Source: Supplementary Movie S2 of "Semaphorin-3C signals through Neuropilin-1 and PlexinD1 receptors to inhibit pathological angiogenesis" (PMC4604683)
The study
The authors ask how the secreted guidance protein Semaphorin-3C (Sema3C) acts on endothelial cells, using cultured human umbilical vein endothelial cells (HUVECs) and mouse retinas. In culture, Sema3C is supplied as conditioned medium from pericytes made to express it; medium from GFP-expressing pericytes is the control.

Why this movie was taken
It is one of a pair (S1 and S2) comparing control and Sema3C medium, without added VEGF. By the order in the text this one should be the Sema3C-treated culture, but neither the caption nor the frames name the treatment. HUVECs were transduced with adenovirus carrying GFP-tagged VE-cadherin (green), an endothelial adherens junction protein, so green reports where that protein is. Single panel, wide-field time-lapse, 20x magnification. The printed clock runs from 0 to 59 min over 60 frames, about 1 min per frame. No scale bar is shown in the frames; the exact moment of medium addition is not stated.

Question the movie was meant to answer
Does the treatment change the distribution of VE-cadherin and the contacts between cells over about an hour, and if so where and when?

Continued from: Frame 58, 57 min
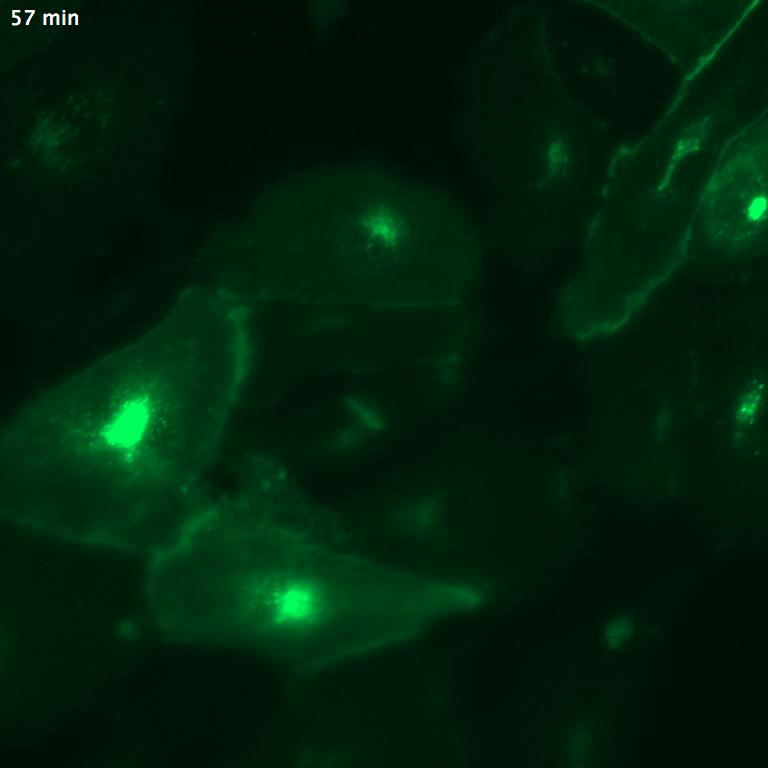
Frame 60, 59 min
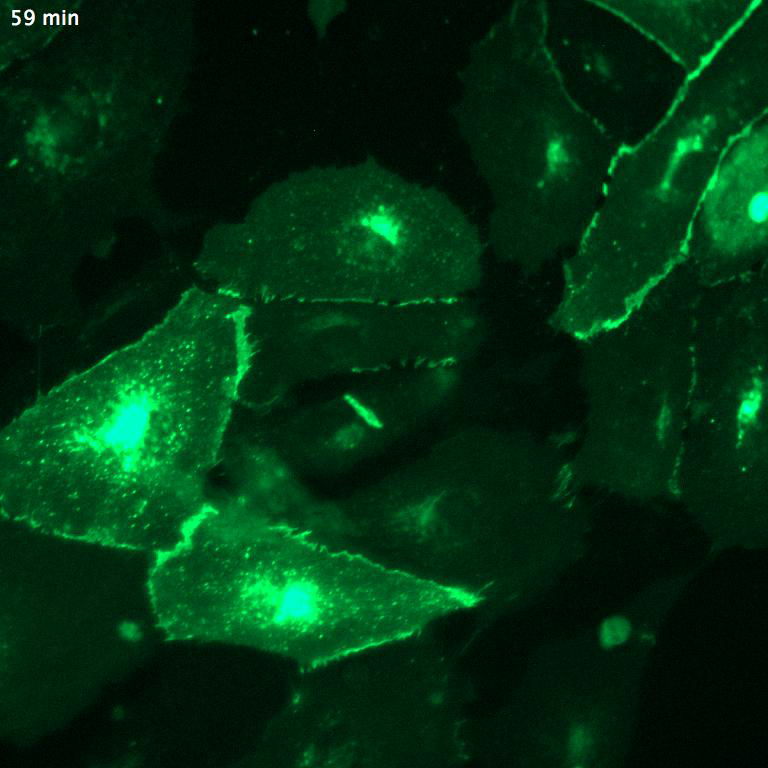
The endothelial cells end the hour still partly joined, with serrated, tensioned junctions beside free margins. They hold still to 58 min; the abrupt sharpening at 59 min is refocusing with a brighter display, not a one-minute burst of VE-cadherin assembly, since every border lies where it was. The rebuilt contact between the two brightest cells is a dense, jagged VE-cadherin band, and the dark gap at its inner end is real. Spikes line the brightest cell's right border and the lower bright cell's upper border, probably where actomyosin still pulls across adhesions.

Bare space now separates the upper central and faint central cells from the upper-right cell, and runs beneath the right-hand cell. The upper central cell's outer margin has lost the VE-cadherin comb it carried at 0 min. Of the two right-hand vertical junctions, one survives as a beaded line and the other only as slanted patches.

Puncta fill both bright cells. Compared with 0 min at similar sharpness, they are somewhat more numerous in the brightest cell and fewer in the lower one, so no consistent rise is seen. That does not exclude uptake: from other work, Sema3A promotes neuropilin-1-dependent endocytosis of adhesion receptors (PMC9300702), and turnover is invisible in static counts.

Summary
Endothelial cells join through VE-cadherin, whose trans-binding is coupled by catenins to actin, so each border balances adhesion against contractile pull. At 0–1 min the sheet was largely joined, with continuous lines beside comb-like borders. Over 2–4 min junctions thinned and beaded. By 9 min many borders had become spikes, and gaps opened at corners, including between the two brightest cells and beside the upper central cell. This fits cells contracting while some adhesions held, though neither force nor actin was imaged.

From about 12 min the responses diverged. Between the brightest cells the openings shrank, the outer notch sealed by about 31 min, and a contact grew from a surviving patch to more than twice its 31 min length by 55 min. The brightest cell spread on its far-left side. The upper central cell's right end withdrew steadily and lost its last strand to the upper-right cell by about 31 min. The faint cell below it held until about 40 min, then also drew in. Bare spaces enlarged beneath the right-hand cell, and the top process shortened throughout. Focus softened steadily until 58 min, so late smoothing and fading are unreliable; borders were sharp again at 59 min.

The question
Partly answered. VE-cadherin redistributed and contacts changed within the hour: continuous lines became beads and spikes by 4–9 min, most clearly at corners and weakly labelled borders. Comparing the two sharp frames, 0 and 59 min, confirms lasting retraction of the central cells, loss of the lower faint central junction and part of the upper one, survival of many upper-right contacts, and roughly a doubling of the darkest, apparently bare area. The response was local, not complete disassembly. Puncta in the sharp frames rose in one bright cell and fell in the other, so a consistent internalization is not seen, nor excluded.

In the companion movie S1, presumably the control, the long central junctions stay continuous over the first 15 min and one opening closes, although a faint right-hand junction breaks up and small gaps form there too. Early beading and wide central separation are therefore stronger here. With one field each, no named treatment or addition time, and a control that ends less sharply focused, this is consistent with Sema3C loosening contacts but does not prove it.

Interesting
Corners opened before many straight borders by 9 min, and one upper-right corner parted and rejoined three times (apart near 8, 25 and 39–47 min; joined near 15, 33 and 53–55 min). Multicellular corners may concentrate tension or have weaker adhesion. Fairly sure of the cycling, unsure of the cause. Test: image actin and phospho-myosin, use laser ablation, and inhibit ROCK.

The brightest pair rebuilt its contact outward from a surviving VE-cadherin patch (31–55 min). Residual clusters may seed repair when protrusion restores membrane overlap; in other HUVEC work, junction-associated lamellipodia create new VE-cadherin adhesion sites and close small gaps (PMC5738342). Fairly sure of the regrowth, less of the seeding. Test: confocal imaging with a membrane and Rac reporter, photobleaching, and Rac inhibition.

Faint borders in the centre were lost, while several strongly labelled ones persisted or recovered. Extra VE-cadherin from the adenovirus may protect contacts, or faint lines may simply fall below detection. Low confidence, since the faint top right-hand border also survived. Test: vary expression, or tag endogenous VE-cadherin, and score separation using an independent membrane dye.

